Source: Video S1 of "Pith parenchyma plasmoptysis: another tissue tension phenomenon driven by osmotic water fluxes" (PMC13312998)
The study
The author cuts pith parenchyma, the central and innermost stem tissue, from the growth zone of dark-grown Castor bean (Ricinus communis) hypocotyls. He follows the size of the isolated pieces in different media to test what governs their behaviour once the surrounding tissues are gone.

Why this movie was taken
It is part of the basic description of isolated pith under standard conditions. Pieces about 6 mm long at the start are prepared in air and placed at once in dilute potassium phosphate buffer (15 mOsm, pH 6.3, osmotic pressure about 0.04 MPa). Imaging is time-lapse through a macroscope with a colour camera; there is no fluorescent marker or stain. The cells are naturally packed with starch grains. After a title card, the file has three parts, A to C, apparently shown one after another, with closer views of the tissue surface and of a single cell in the later parts. The last usable frame has a 200 µm scale bar. Frame interval is not known.

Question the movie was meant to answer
What happens over time to the size of the isolated tissue, and to its surface and individual cells, in this medium?

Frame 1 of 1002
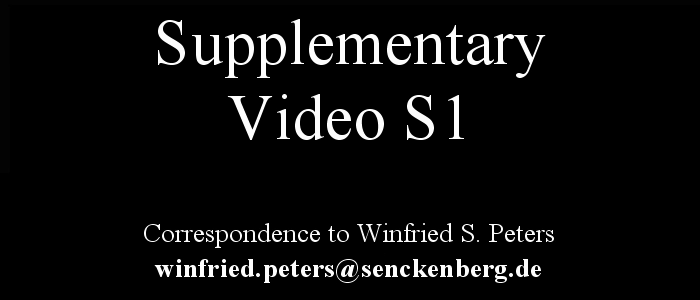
The pith parenchyma at the core of a Castor bean hypocotyl consists of thin-walled, highly vacuolated cells, here packed with starch grains. Each cell takes up water osmotically, and its wall resists the swelling, so turgor builds up. In the growth zone of many stems, the stiffer epidermis and outer tissues are thought to hold the pith in longitudinal compression while the pith keeps them stretched. This is the classic tissue tension. Growth in darkness favours rapid hypocotyl elongation, so these walls are probably highly extensible.

Cutting the pith free removes that mechanical restraint, and its supply from the rest of the stem. The buffer, at about 0.04 MPa, is far more dilute than typical plant cell sap, so intact cells should have a strong gradient for water entry. If so, the pieces could lengthen, first by elastic release and then by uptake with wall yielding. How far and how long this continues, and whether surface cells withstand it without their outer neighbours, is what the movie can test. Cells damaged by cutting may behave differently.

This frame is only the title card and shows no tissue, so the starting length, turgor state and surface condition of the pith cannot yet be judged.

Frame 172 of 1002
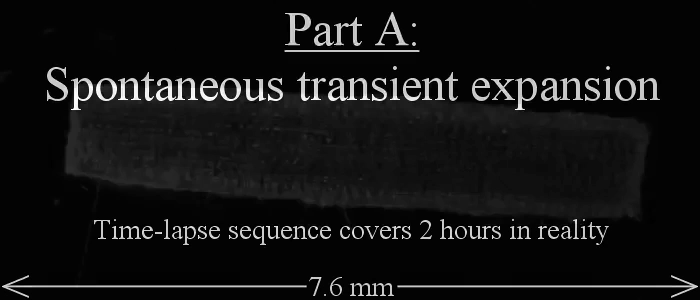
The isolated pith is now in view as an intact, nearly straight cylinder, about 6.3 mm long and 1.2 mm wide against the 7.6 mm field. This is close to the stated starting length of about 6 mm, so it gives a baseline. No swelling can be claimed yet, since the tissue is only fading in and its rising brightness is not biological. Faint lengthwise streaks probably follow the cell files, and the lack of bending suggests no strongly one-sided release of stress.

The author's caption calls the response a "spontaneous transient expansion" over 2 hours, which sharpens my earlier expectation of lengthening alone. Water entry with wall yielding should leave the tissue permanently longer. A later shrinkage would instead imply that much of the stretch was elastic and that cells then lost turgor, perhaps by leaking solutes or bursting. Water must also cross roughly 0.6 mm of tissue to reach the core, so surface cells probably hydrate first.

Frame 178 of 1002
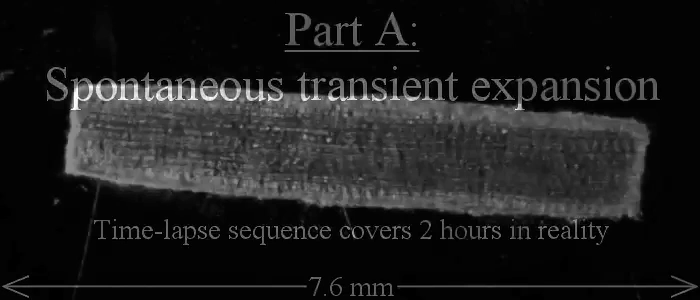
The isolated pith has not measurably lengthened or thickened: both cut ends and the flanks keep their positions, so the piece is still about 6.3 mm by 1.2 mm. The brightening is the title fade, not a tissue response. Either little real time has passed, or this is a held first image, so it does not argue against water uptake.

What the frame adds is tissue structure. Cells lie in lengthwise files with short cross-divisions, the arrangement expected of stem pith that grows mainly along its axis. Swelling in such files could add up along the piece, although the direction depends on wall mechanics. Without stain, contrast comes from scattered light, probably mostly from starch grains, with some from walls and any trapped air. The paler flanks and ends may be cut or obliquely lit surfaces; they do not by themselves show cell damage. The edges are still fairly even, with no obvious sloughing of cells at this magnification.

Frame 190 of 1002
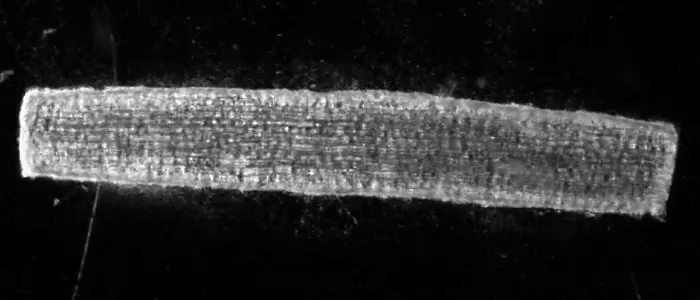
The isolated pith is now expanding along its axis. Both cut ends advance past fixed marks on the dish, taking the piece from about 6.3 to 7.1 mm (roughly 13%), while its outline narrows from about 1.2 to 1.13 mm. The cell files in the middle of the piece lengthen by a similar fraction but keep their spacing, so the inner tissue probably gains volume, most likely by osmotic uptake from the dilute buffer. The narrowing comes from the flanks, where the pale rim thins on both sides, perhaps as outer cells collapse or buffer displaces air among them. Depth is unseen, so a volume gain for the whole piece is not shown. Instant elastic release should largely have happened at excision, in air.

Growing stem cells commonly have mainly transverse cellulose microfibrils, which would resist widening and direct turgor along these files. Whether the walls are stretching reversibly or yielding cannot be told yet. The piece also bows slightly, so the flanks are probably not lengthening equally, which modifies my earlier remark about one-sided release.

Extension is quick at first, then the last few frames add almost nothing, too brief to call a plateau. The piece stays coherent, although faint granular material near its flanks may be shed cell contents or debris.

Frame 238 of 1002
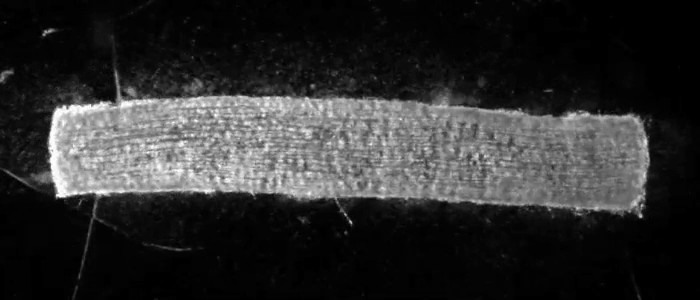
The isolated pith has passed its maximum and is now giving back most of the length it gained. It creeps from about 7.1 to 7.2 mm, holds briefly, then shortens with increasing speed to about 6.5 mm. Both cut ends retreat along the axis of expansion. The outline also narrows from about 1.13 to 1.07 mm, and from the maximum onward the files close up by about 4%, so the tissue loses both length and girth, as expected if it gives up water. Most of the earlier stretch was therefore recoverable, probably elastic wall strain held by turgor, with little lasting wall yielding so far.

If the buffer is unchanged, intact cells should still draw in water, so shrinkage implies that many cells are losing turgor. They do not lose it together. The stretch next to one cut end has shortened by about 20% and the opposite half by 11-13%, but the region between them by only about 5%. The granular cell pattern fades to a smoother grey most strongly at the end that shortened most, and survives best where shortening is least. That fits failure spreading inward from the cut ends, where cells meet the buffer first. Probably these cells burst, but solute leakage or flooding of air spaces could also fit; no single rupture is resolved. The piece also bows more, suggesting unequal shortening of its flanks.

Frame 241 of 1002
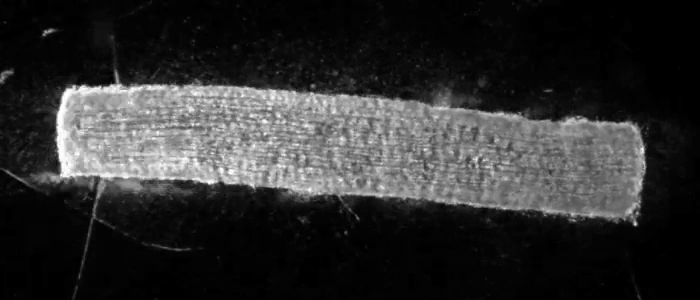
The isolated pith keeps losing length as its cells give up stored wall strain, shortening from about 6.5 to 6.4 mm, close to its starting 6.3 mm, with width little changed. Nearly all the gain has now been recovered, which strengthens the reading that expansion was mostly elastic stretch held by turgor, with little lasting wall yielding.

The piece also swings abruptly, one end up and the other down, after a step of nearly pure shortening. This is mainly whole-body rotation and not growth. Shrinking tissue was probably lightly stuck to the dish and slipped free, though a disturbance of the medium could do the same; the bow eases slightly.

The swing uncovers a band of pale granular material beside the vacated flank, probably starch or other contents shed from surface cells. This supports leakage or rupture but does not date it: cells opened by cutting could also have released it. Any further smoothing of the cell pattern at that end is uncertain because image compression blurs it.

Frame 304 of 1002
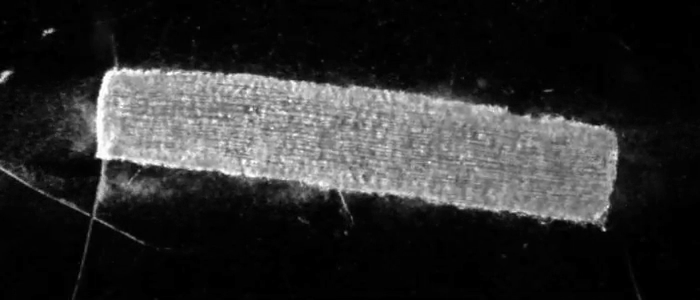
The isolated pith has shrunk well past its starting length, falling from about 6.3 to 5.6 mm, roughly 10% below its initial size and over 20% below its peak. Cells at excision were therefore probably already turgid, with walls stretched along the files, and that strain is now released too. This corrects my earlier inference: returning to 6.3 mm did not show that little yielding had occurred, because 6.3 mm was not the turgor-free length.

The contraction becomes general. The end that shortened first adds almost nothing early in this interval, while the middle catches up, so the tissue has soon shortened by a similar fraction along most of its length. Shortening is quick at first, then slows steadily and is almost finished, as expected if walls are approaching their relaxed length and few cells still hold pressure. The outline widens a little, from about 1.09 to 1.14 mm, and the files spread apart slightly, so the late recoil is lengthwise only.

The coarse cell mottling in the middle gives way to a more even grey, consistent with turgor loss reaching cells there, while the files stay attached. The retreating end leaves a granular cloud just beyond it, probably released starch. Rupture or solute leakage remains possible; neither is resolved.

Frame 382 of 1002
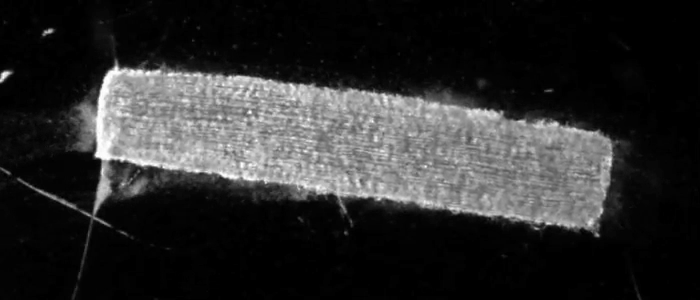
The isolated pith is settling at its relaxed length. It loses only about another 1% (roughly 5.6 to 5.55 mm), mostly early in the interval, then almost stops, with its width steady near 1.15 mm. Cells with intact membranes in this dilute buffer should still be able to take up water and stretch their walls, yet the piece does not lengthen again. Turgor loss is therefore probably lasting across most of the tissue, and the plateau suggests that little recoverable wall strain remains. It cannot distinguish burst cells from leaky ones.

The files stay joined and the piece keeps its shape, so walls and cell-to-cell adhesion outlast the loss of pressure. One end stays put while the other creeps inward and drifts sideways, probably because local sticking lets the shrinking piece pivot.

The granular haze beyond the anchored end draws into a denser clump against the cut face. This could be released starch gathered by currents or held in sticky cell contents; it does not demonstrate new release.

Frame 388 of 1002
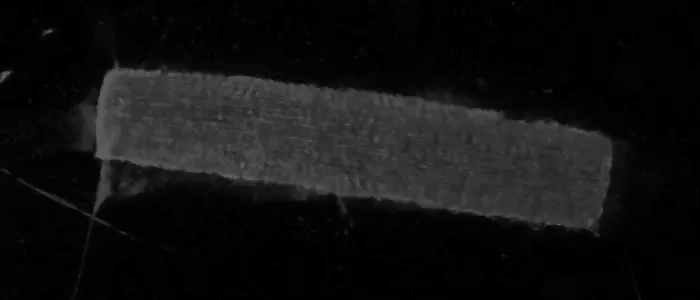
The isolated pith does not visibly change: both cut ends and flanks stay put, at about 5.55 mm long and 1.15 mm wide. The dimming is an editing fade that closes this sequence, so it says nothing about the cells. The smoothing of the cell pattern here comes with the fade and image compression while the tissue is still.

Just before the fade, lengthwise files and bright speckles were still clear across most of the piece, so much of the starch probably remains within the cell walls. Cells can lose pressure without emptying: a torn membrane or leaking solutes would suffice, whereas starch grains need a broken wall to escape. The granular material outside therefore probably came from a limited set of surface or cut cells. Closer views are needed to separate bursting from leakage.

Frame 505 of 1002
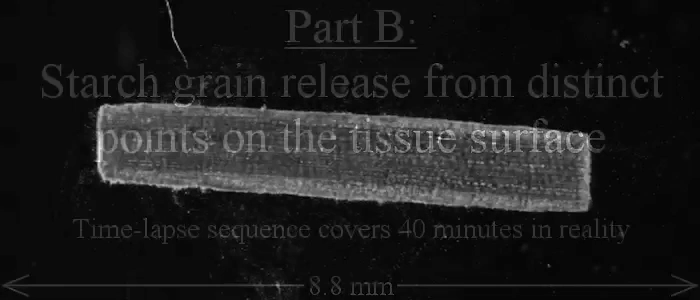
The isolated pith here is at the start of a new sequence, probably with a different piece. At about 6.2 mm long and 1.1 mm wide in the 8.8 mm field, it is well above the 5.55 mm reached by the relaxed tissue, so it is not a continuation of that shrunken state. Its cells are therefore probably still turgid, with straight files and fairly even cut edges. No change can be measured yet.

The author's caption announces starch release "from distinct points" on the surface over 40 minutes. Grains are too large to cross an intact wall, so local release would mean that individual walls open, favouring cell rupture over solute leakage alone, at least at those sites. Timing is the test: bursting under pressure should eject grains suddenly from previously closed spots, perhaps during expansion, whereas cells opened by cutting should shed them from the outset. Sparse specks already lie around the piece, but no release is visible yet.

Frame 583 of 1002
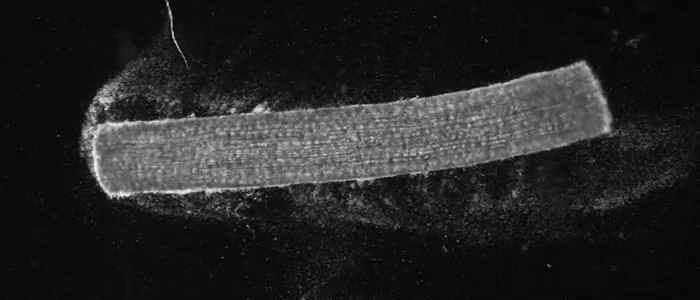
The pith goes through the same transient again, and its surface cells shed granules while it is still extending. The piece lengthens from about 6.2 to 7.1 mm, quickly at first and evenly along its length, pauses, then shortens with increasing speed to about 6.4 mm. File spacing inside hardly changes during extension, but the pale rim disappears from both flanks and the outline narrows from about 1.1 to 1.0 mm, so outer cells may collapse or lose trapped air.

Small plumes are already present early in extension. They strengthen into separate streaks at scattered flank sites near the maximum, and material later spreads beyond the far end. Release that builds with stretch favours surface cells bursting under turgor, although cells opened by cutting could contribute. Starch grains probably make up much of it, driven out by pressure or carried by currents. When the shrinking piece swings and bows, it leaves rows of tufts behind, marking local sources.

Both cut ends also become convex, so the core probably outstretches the flanks where cells fail first. Contraction then starts at the ends: the far end shortens by about a fifth and the near end by over a tenth while the middle keeps its peak length. The far end also loses its cell pattern first, which fits failure spreading inward from the cut faces.

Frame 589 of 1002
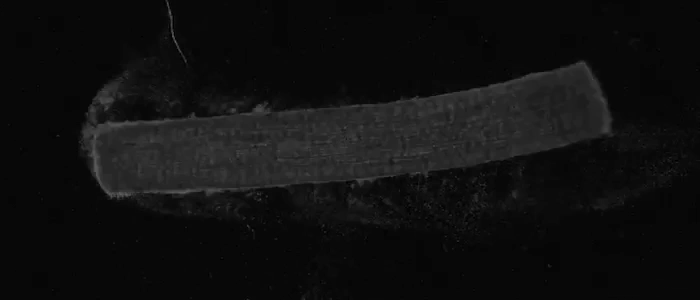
The isolated pith does not visibly change: both cut ends, the bowed flanks and the surrounding granular deposits keep their places at about 6.4 mm long and 1 mm wide, while an editing fade closes the sequence. The tissue is therefore last seen partway through its contraction, with its ends shortened and its middle still near peak length. If this piece behaves like the first, which relaxed to about 5.55 mm, many walls in the middle probably still hold recoverable strain and many cells there still hold turgor.

The blocky smoothing of the cell files appears abruptly as the fade starts, with no movement, so it is a compression effect. The smoother texture at the far end was there before the fade, where the tissue had shortened most, so it still counts as a sign of failing cells.

The last clear view still shows bright speckles in files across most of the pith, beside a sizeable granular deposit outside. Surface cells have probably lost starch locally while most inner cells keep theirs. Whether single cells burst or leak needs the closer views.

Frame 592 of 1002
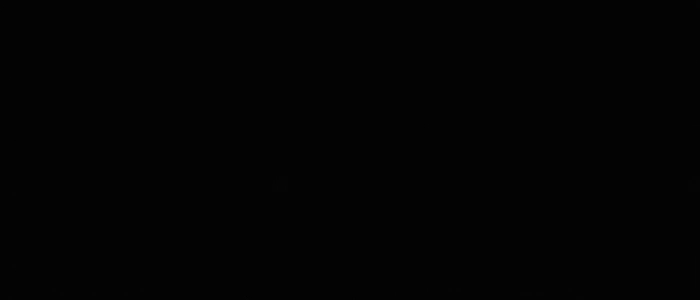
The pith shows no change before this sequence closes: its ends, bowed flanks and shed granules hold position until the picture fades to black, so the blank frame does not mean that tissue or starch has disappeared.

The captions now give a rough timescale. This sequence is said to cover 40 minutes, against 2 hours for the first, which probably explains why this piece was left at about 6.4 mm, before full relaxation. Extension, peak and the start of shrinkage therefore all fit within about 40 minutes, so turgor is lost soon after maximum stretch, first near the cut ends.

Starch left from scattered surface sites, yet whole sections near the ends shortened, which an intact, turgid core there should have resisted. Pressure loss in those sections probably reached many inner cells as well, by bursting or by leakage without visible starch escape, while the middle had not yet given way. A single-cell view could show whether a wall opens suddenly while the cell is swollen.

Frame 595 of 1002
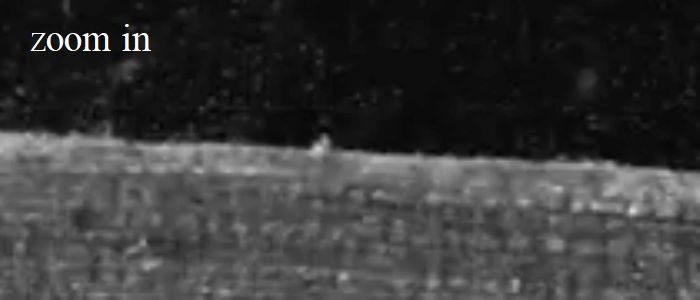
The pith surface is now seen at closer range, probably a magnified replay of the same release sequence, so the jump from black is an edit and no change in the tissue can be measured yet. The flank is straight and nearly continuous, without the bowing and large deposits of the shrinking piece. Its cells are therefore probably still turgid and early in their expansion.

Just beneath the pale, smoother rim, brighter spots lie in lengthwise files, as expected if starch remains inside most cells. One small bright tuft projects from the flank, with a fainter one further along, while sparse specks already float outside. These tufts could be cells opened by cutting or the first sites of rupture. A tuft that feeds material from the outset would favour cutting, whereas sudden release from a smooth stretch of surface would favour bursting under turgor.

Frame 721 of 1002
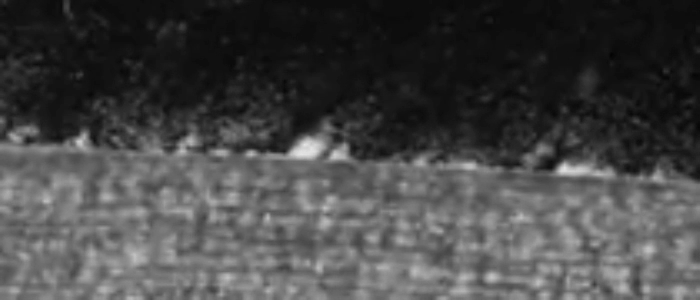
Surface cells are emptying starch at discrete points while the pith stretches, which favours bursting under turgor. New tufts emerge from stretches of flank that looked closed. The brightest appears beside the original tuft only after most of the lengthening is done, then swells quickly and stays attached. The older tuft changes little, so cutting damage alone is a poor explanation, though some sites may be cut cells or weakened walls that open late.

The cells keep lengthening along the axis: landmarks in the files move apart by about 17%, quickly at first, then almost stop, while a fixed mark outside stays put and the spacing between files hardly changes. Release therefore spans fast extension and the approach to the maximum, and most of it precedes visible shrinkage.

A loose granular cloud lingers near the flank, probably starch pushed out and left to settle. The pale rim vanishes and the edge recedes slightly, perhaps as outer cells collapse or buffer replaces air among them. Rolling of the piece is a poor explanation, because the wide view showed the rim fading on both flanks. Mottled files persist beneath, so most inner cells probably retain starch. No individual wall is seen opening.

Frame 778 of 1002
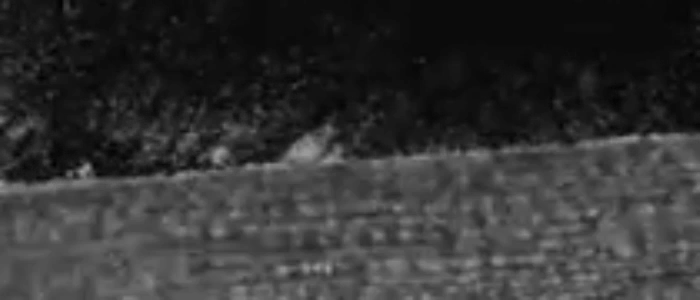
The pith passes its maximum extension and begins to contract, then swings bodily. It first holds almost still; then one flank sector advances while the other withdraws, pivoting near the brightest starch tuft. Once the turn is allowed for, landmarks along the files have drawn together by about 2%, and the files themselves have closed up by a similar amount, so this section is just starting to lose water. The wide view showed the cut ends shortening far more by this stage, so falling turgor there and uneven release from the dish probably drive the motion.

No clear new starch site opens, so local rupture has probably slowed once surface cells stop being stretched. Where the flank withdraws, one tuft travels with it, but haze and loose clumps stay behind, showing which starch is still attached and which is free. Where the flank advances, deposits vanish, probably overridden or displaced. A thin pale line sharpens along the edge with the swing, but the broad pale rim seen before extension does not return.

The late dimming and smoothing belong to the closing fade and do not show that cells emptied.

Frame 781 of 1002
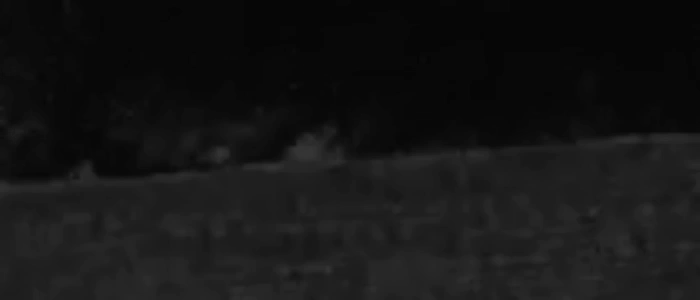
The pith does not visibly change: its flank and the starch tufts attached to it hold position while the sequence fades out, so the dimming and the loss of fine grains and cell files say nothing about the cells.

The last clear view shows surface failure as local. A few tufts sit on an otherwise continuous flank, and mottled files persist just beneath them, so neighbouring cells probably kept their walls closed and their starch inside. These few open cells seem too few to explain the shortening of the whole piece seen in the wide views. Many cells without visible starch loss have therefore probably lost pressure too, through torn membranes, solute leakage or small wall breaks that this magnification cannot resolve. A view of one cell is still needed to show whether a wall opens suddenly under turgor.

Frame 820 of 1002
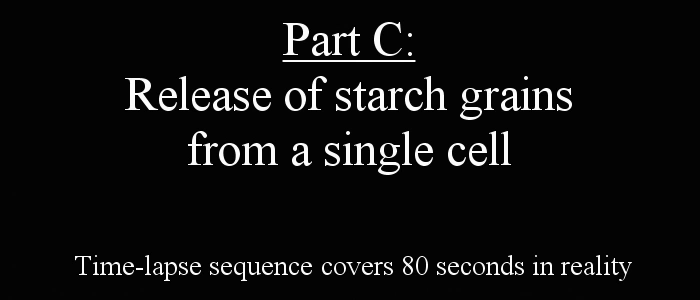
No pith cell is in view yet: this card only introduces the single-cell sequence, so nothing new can be said about wall or turgor state. It does supply two facts from the author. The shed granules are starch grains, as I had inferred, and the release from one cell is followed over 80 seconds, far shorter than the 40-minute and 2-hour sequences. One cell's loss can therefore be brief while the tissue's rise and fall is slow, as expected if many cells fail at different times.

The course of release should be informative. A bursting turgid cell should discharge its stored pressure almost at once, in a fast jet that soon weakens. Flow sustained for tens of seconds would need another drive, probably turgid neighbours squeezing the opened cell or water still entering an intact vacuole. A slow, steady spill would fit a cell opened by cutting.

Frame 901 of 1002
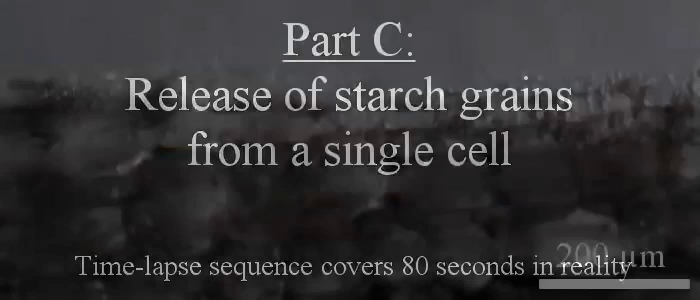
The pith surface is only now fading in at near-cellular scale, so no starch release or change in any cell can be claimed yet. By the 200 µm bar, the view spans a little under 1 mm of flank. Blurred pale patches below the surface, roughly 50–100 µm across, are probably single parenchyma cells or clusters of their starch, although the fade and compression hide the walls.

The flank is not a smooth skin at this scale. Along one stretch it carries a ragged fringe of small pale pieces, which could be torn walls of cells opened by cutting or starch already shed and clinging there. The medium above looks clear, with no evident plume.

This matters because cutting exposes pith walls that have no epidermis over them. A discharge from the fringe could come from a cell already opened by cutting, whereas sudden release from a closed patch would point to a turgid cell bursting.

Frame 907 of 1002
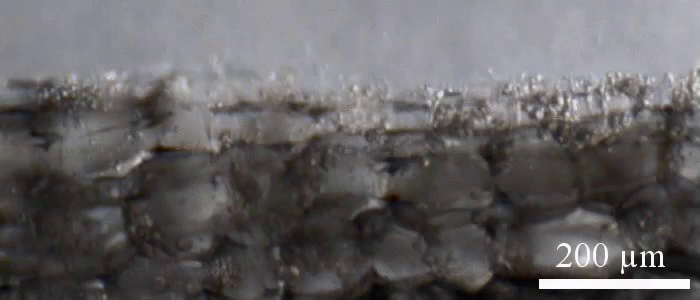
The pith has not visibly changed: cell outlines and surface granules hold their places while the fade-in finishes, and no release has begun. What can now be read is the starting state. Beneath the surface, individual parenchyma cells about 70–135 µm across have rounded, bulging outlines, consistent with turgor pushing on thin walls, although shape alone cannot prove pressure. Dark gaps between them are probably intercellular spaces or shaded walls.

The outermost 50–70 µm differs: it holds bright granules among lengthwise wall lines. The ragged fringe I described earlier is therefore probably mostly starch, with torn walls perhaps mixed in. These grains may lie in cells opened by cutting, or have been shed and stuck there.

So some starch was exposed before this sequence began. Only a discharge traceable to one closed, rounded cell would show bursting; grains loosening from this layer would not.

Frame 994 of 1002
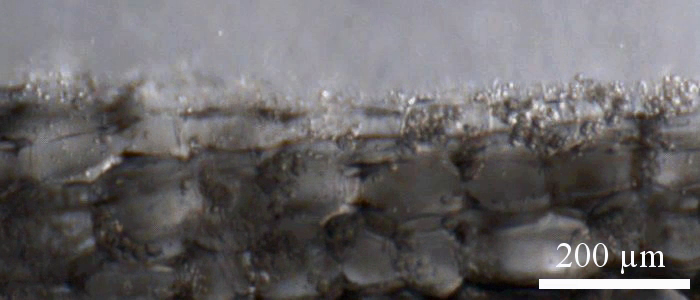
One surface pith cell, probably bursting under turgor, expels its starch. The granular patch the author marks stays packed in place for roughly half the interval. A clump of grains about 100 µm wide then stands about 30-50 µm out from the flank, and in the next still it blurs and thins into haze while some grains stay at the site. If the stated 80 seconds spans this sequence, its successive stills are about ten seconds apart, and the discharge falls within one such step. Such a brief burst after a quiet period suggests stored pressure opening a wall, not the slow spill of a cell already cut, though no tear is resolved.

The tissue meanwhile drifts some 40 µm along its axis, but its files do not measurably lengthen before the discharge and gain well under 1% by the end. The wall therefore gives way without visible stretching of its surroundings, so sustained turgor may be enough; whether the whole piece is extending or near its maximum cannot be seen here. Neighbouring cells keep their rounded outlines and other granular patches hold their starch, so rupture is local.

I earlier took this outer layer's grains as exposed; at this site they were probably still enclosed. Whether inner cells burst or leak remains unseen.

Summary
Pith cells draw water from dilute buffer, and their turgor stretches thin walls no longer restrained by outer stem tissues. By the author's captions, the first sequence spans 2 hours, the second 40 minutes and the single-cell view 80 seconds. The first piece lengthened from about 6.3 to 7.2 mm, peaking within roughly 10 minutes if the frames are evenly spaced, then contracted with gathering speed to 6.4 mm by frame 241. It slowed and settled near 5.55 mm (frame 382). The second rose from 6.2 to 7.1 mm and was back at 6.4 mm within its 40 minutes. Extension was nearly even along each piece, but contraction began toward the cut ends and reached the rest later. Surface cells shed starch at scattered points, mostly before shrinkage began. Close up, one starch patch stayed put, then discharged within about ten seconds while its neighbours kept their shape. Swelling therefore probably bursts surface cells. Lasting turgor loss, by bursting or leakage, probably spreads inward and lets stretched walls recoil.

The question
The isolated pith expands only transiently: it lengthens by about 14%, then shrinks to about 12% below its starting length. The movie shows this clearly in one piece (frames 178–382); a second repeats the rise and early fall (frames 505–583). Surface changes are also clear: starch leaves discrete sites during extension (frames 583 and 595–721). At cell scale the answer is partial. One cell site ejects starch abruptly (frames 907–994), which fits bursting under turgor, but no wall is seen tearing. The cause of contraction is not settled here, because pressure and membrane integrity in inner cells are not visible. The paper's companion movies help: pith under oil keeps its length until it meets a water droplet, then rises about 14% and falls below its start, whereas pith still attached to a complete hypocotyl segment is about 11% longer after 7 hours, with no collapse. Free water therefore seems to drive the rise, and collapse is not inevitable.

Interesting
1. The pith ends shorter than it began (frames 178, 382). Its cells were probably already turgid, with strained walls, at excision. Fairly confident: the droplet-fed piece in the companion movie also ends about 6% short. Test: measure initial turgor with a pressure probe, and compare final length with freeze-thawed pieces.

2. Inner files lengthen by about 17% while their spacing hardly changes, yet the outline narrows by roughly a tenth or less as both pale flanks fade (frames 178–190, 505–583). Walls are probably much stiffer transversely, perhaps through transverse cellulose, while outer cells may collapse or lose trapped air. The observation is firm in projection, the causes guesses. Test: image cellulose orientation, measure depth, and repeat with degassed pieces.

3. Contraction starts toward the cut ends (frames 190–241, 541–583) and is far wider than the few sites that shed starch. Many inner cells may lose turgor without visible starch loss, perhaps in a cascade as failing cells shift load to neighbours. Fairly confident about the ends-first order, moderately about hidden turgor loss, unsure about the cascade. Test: follow membrane-integrity dyes with depth and distance from the cut, and add osmoticum at the peak to see whether failure stops.

